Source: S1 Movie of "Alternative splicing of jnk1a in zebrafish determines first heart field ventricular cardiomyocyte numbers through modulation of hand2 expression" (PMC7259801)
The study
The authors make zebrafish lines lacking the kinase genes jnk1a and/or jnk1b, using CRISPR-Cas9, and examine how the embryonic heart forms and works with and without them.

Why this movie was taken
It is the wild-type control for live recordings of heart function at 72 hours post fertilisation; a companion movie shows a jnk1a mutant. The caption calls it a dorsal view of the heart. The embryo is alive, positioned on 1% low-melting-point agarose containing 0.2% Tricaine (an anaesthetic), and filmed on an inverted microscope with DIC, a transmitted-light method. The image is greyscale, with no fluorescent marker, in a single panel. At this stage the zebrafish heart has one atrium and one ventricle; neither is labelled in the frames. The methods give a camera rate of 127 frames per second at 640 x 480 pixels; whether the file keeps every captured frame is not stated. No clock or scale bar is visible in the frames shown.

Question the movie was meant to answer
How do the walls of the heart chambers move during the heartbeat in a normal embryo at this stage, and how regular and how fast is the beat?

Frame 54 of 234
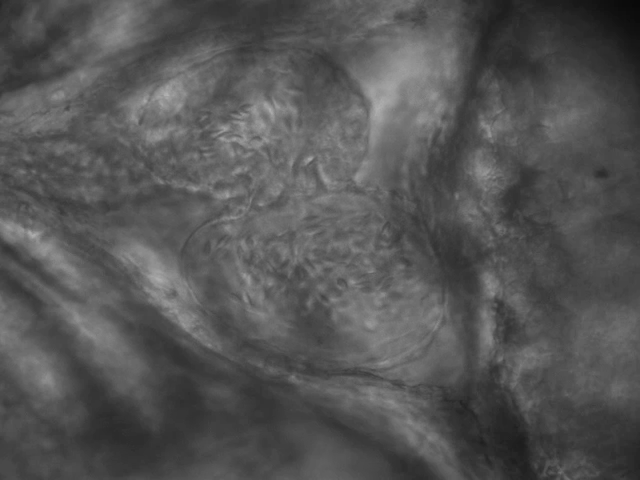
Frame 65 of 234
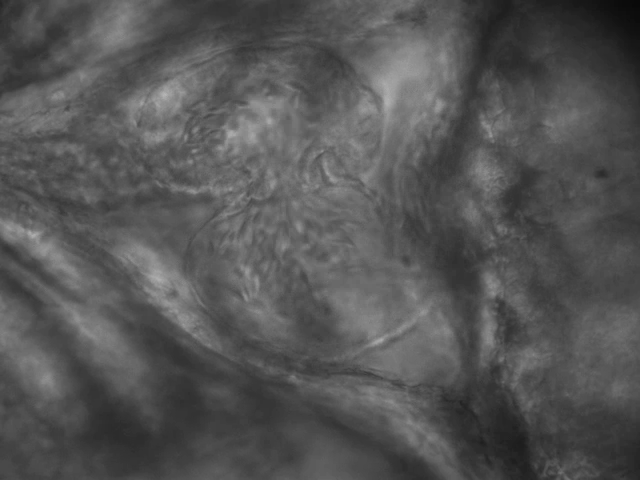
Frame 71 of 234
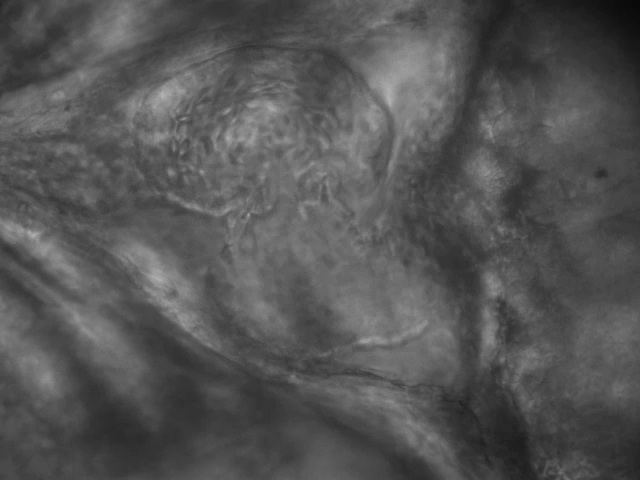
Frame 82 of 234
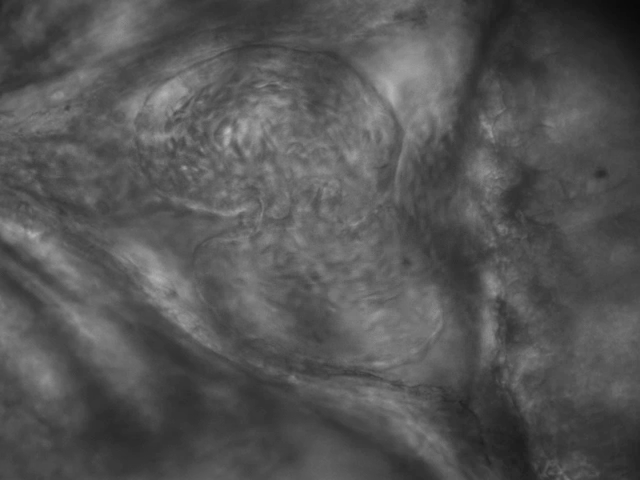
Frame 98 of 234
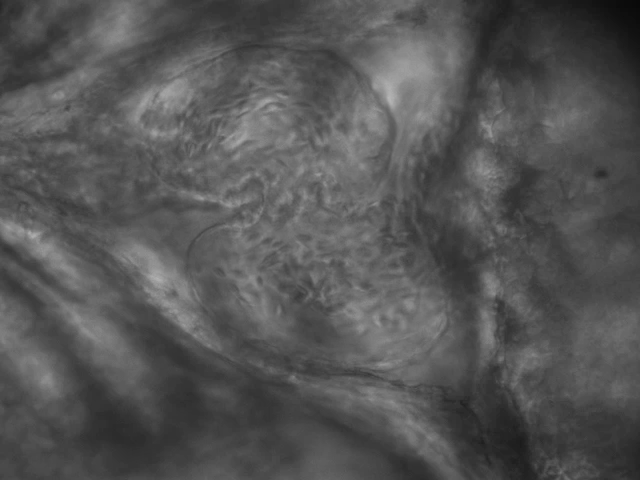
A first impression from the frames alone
Outflow blood turns back toward the heart after atrial emptying while the ventricle is still enlarging. Seen, from the consecutive-frame notes: outflow cells that rested during atrial systole drift toward the heart, then reverse outward at ventricular ejection. The free wall gains its last outward travel over the same interval. Inference: the delayed reversal could be regurgitation through an immature outflow valve, elastic recoil of the outflow tract, or late ventricular suction. Its timing after the atrial push, rather than straight after ejection, is the part that needs explaining. Entry into the ventricle is not resolved.

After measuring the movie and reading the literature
Outflow blood briefly flows back toward the heart
In one normal three-day-old zebrafish embryo, blood in the outflow vessel pauses while the atrium contracts, then slides back toward the ventricle before the next ejection, as expected from reports that the outflow valve does not work fully until about six days.

The claim was that blood in the outflow vessel turns back toward the heart after atrial emptying while the ventricle still enlarges. The test that would decide the mechanism, cells tracked across the outflow valve, cannot be made in this movie: the junction is hidden by wall motion.

Anatomy was settled with Fig 5F, which outlines the ventricle in this recording. Rotated to match, the ventricle is the upper chamber, the atrium the lower, head left, yolk right. Two vessels carry moving cells. The right-hand one drains into the atrium, reverses in atrial systole and flows heartward throughout ejection. It is venous and does not fit the description.

The left vessel is the outflow and does fit. Cells run headward during ventricular contraction (about -4 to -14 px/frame), rest through most of atrial systole, then move toward the ventricle at +1 to +6 px/frame at frames 68-83 and 138-154: 2 of 2 complete intervals, with a third already running at frames 1-5 and a fourth seen only by eye at the end. Vessel edges shift no more than 0.7 px in those intervals and static yolk under 0.1 px/frame. A parallel line shows the return weaker and several frames later.

'Still enlarging' is only partly borne out. The yolk-side wall takes a second outward step of 5.1 px in 2 of 2 intervals, but the headward end moves inward meanwhile. In beat 1 the return begins before that step, which weakens suction as the cause.

The best explanation is ordinary regurgitation. Outflow-tract flow is already reported as bidirectional until leaflets work at 144 hpf, with forward, reverse and no-flow periods (PMC6779468), and reversal at the end of diastole is reported at 3 dpf (PMC8284633). Mechanism is untested here; recoil out of the image plane could contribute.

The mutant movie counts against a general rule of timing: its slower heartward drift starts at or near atrial contraction in 3 of 3 beats, and dense flow barely detects it. One embryo per genotype, different planes and uneven frame timing rule out comparison.

The source paper's Fig 5 and the passages read do not mention or plot outflow reversal. The motion is real, correctly described in one wild-type embryo, and already known for this stage. All that may be left as new is its exact place relative to atrial systole, and published profiles may already show it.

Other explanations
1. Elastic recoil of the outflow tract with blood shuttling but not crossing (about 10%). For: crossing is not seen; slow wall shifts are visible at x=95. Against: edges move no more than 0.7 px during the return. Out-of-plane narrowing is untested.
2. Suction by late ventricular expansion (about 10%; can coexist). For: second outward wall step of 5.1 px in 2 of 2 intervals. Against: in beat 1 the return starts at 68-70, before the step at 77-84; the headward end moves inward.
3. The reader tracked the vein at right (about 5%). For: it too moves toward the heart at 71-87. Against: it reverses in atrial systole in 3 of 3 beats and flows heartward all through ventricular ejection, so it does not rest and does not turn outward at ejection; the left vessel does both.
4. Drift, splice or codec artefact (under 2%). Static yolk is below 0.1 px/frame and the motion recurs.

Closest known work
NEAREST: PMC6779468 (opened at passages; its Fig 1C not viewed). Same: outflow tract, 72 hpf included, forward, reverse and no-flow periods, bidirectional until 144 hpf. Left as possibly new: only the exact place of the reversal relative to atrial systole, and its Fig 1C may already show that.
PMC8284633 (opened at passages): at 3 dpf, flow reversal 'during the end of systole and diastole' across the valves. Differs: averaged along the AV canal to outflow centreline.
PMC2773122 (opened at passages): reversing flow, but at the AV canal.
PMC6542601: could not be opened.

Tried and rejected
- The right-hand vessel was first taken as the site; flow and anatomy show it is venous. Its reversal in atrial systole, 3 of 3 wild-type beats and 3 of 3 mutant beats, is a separate event.
- Ventricular wall trackers by darkest pixel and Viterbi jumped between edges; optical flow replaced them. The wall-to-vein correlation of 0.25 used the faulty track and is not used.
- Beat 2 and 3 averages in a check were overwritten by duplicate labels; a check replaces them.
- Dense flow in the outflow band underestimates fast cells but gives the same sign: return -3.9 and -6.5 px, ejection +13.5 to +14.6 px (+ = headward).
- In the mutant, dense flow showed almost no reversal in the left vessel; only line correlation gave about +1 px/frame.
- AV-canal flow in the return interval mixes leaflets and tissue; no AV claim is made.
- A check returned nothing (probably timed out).

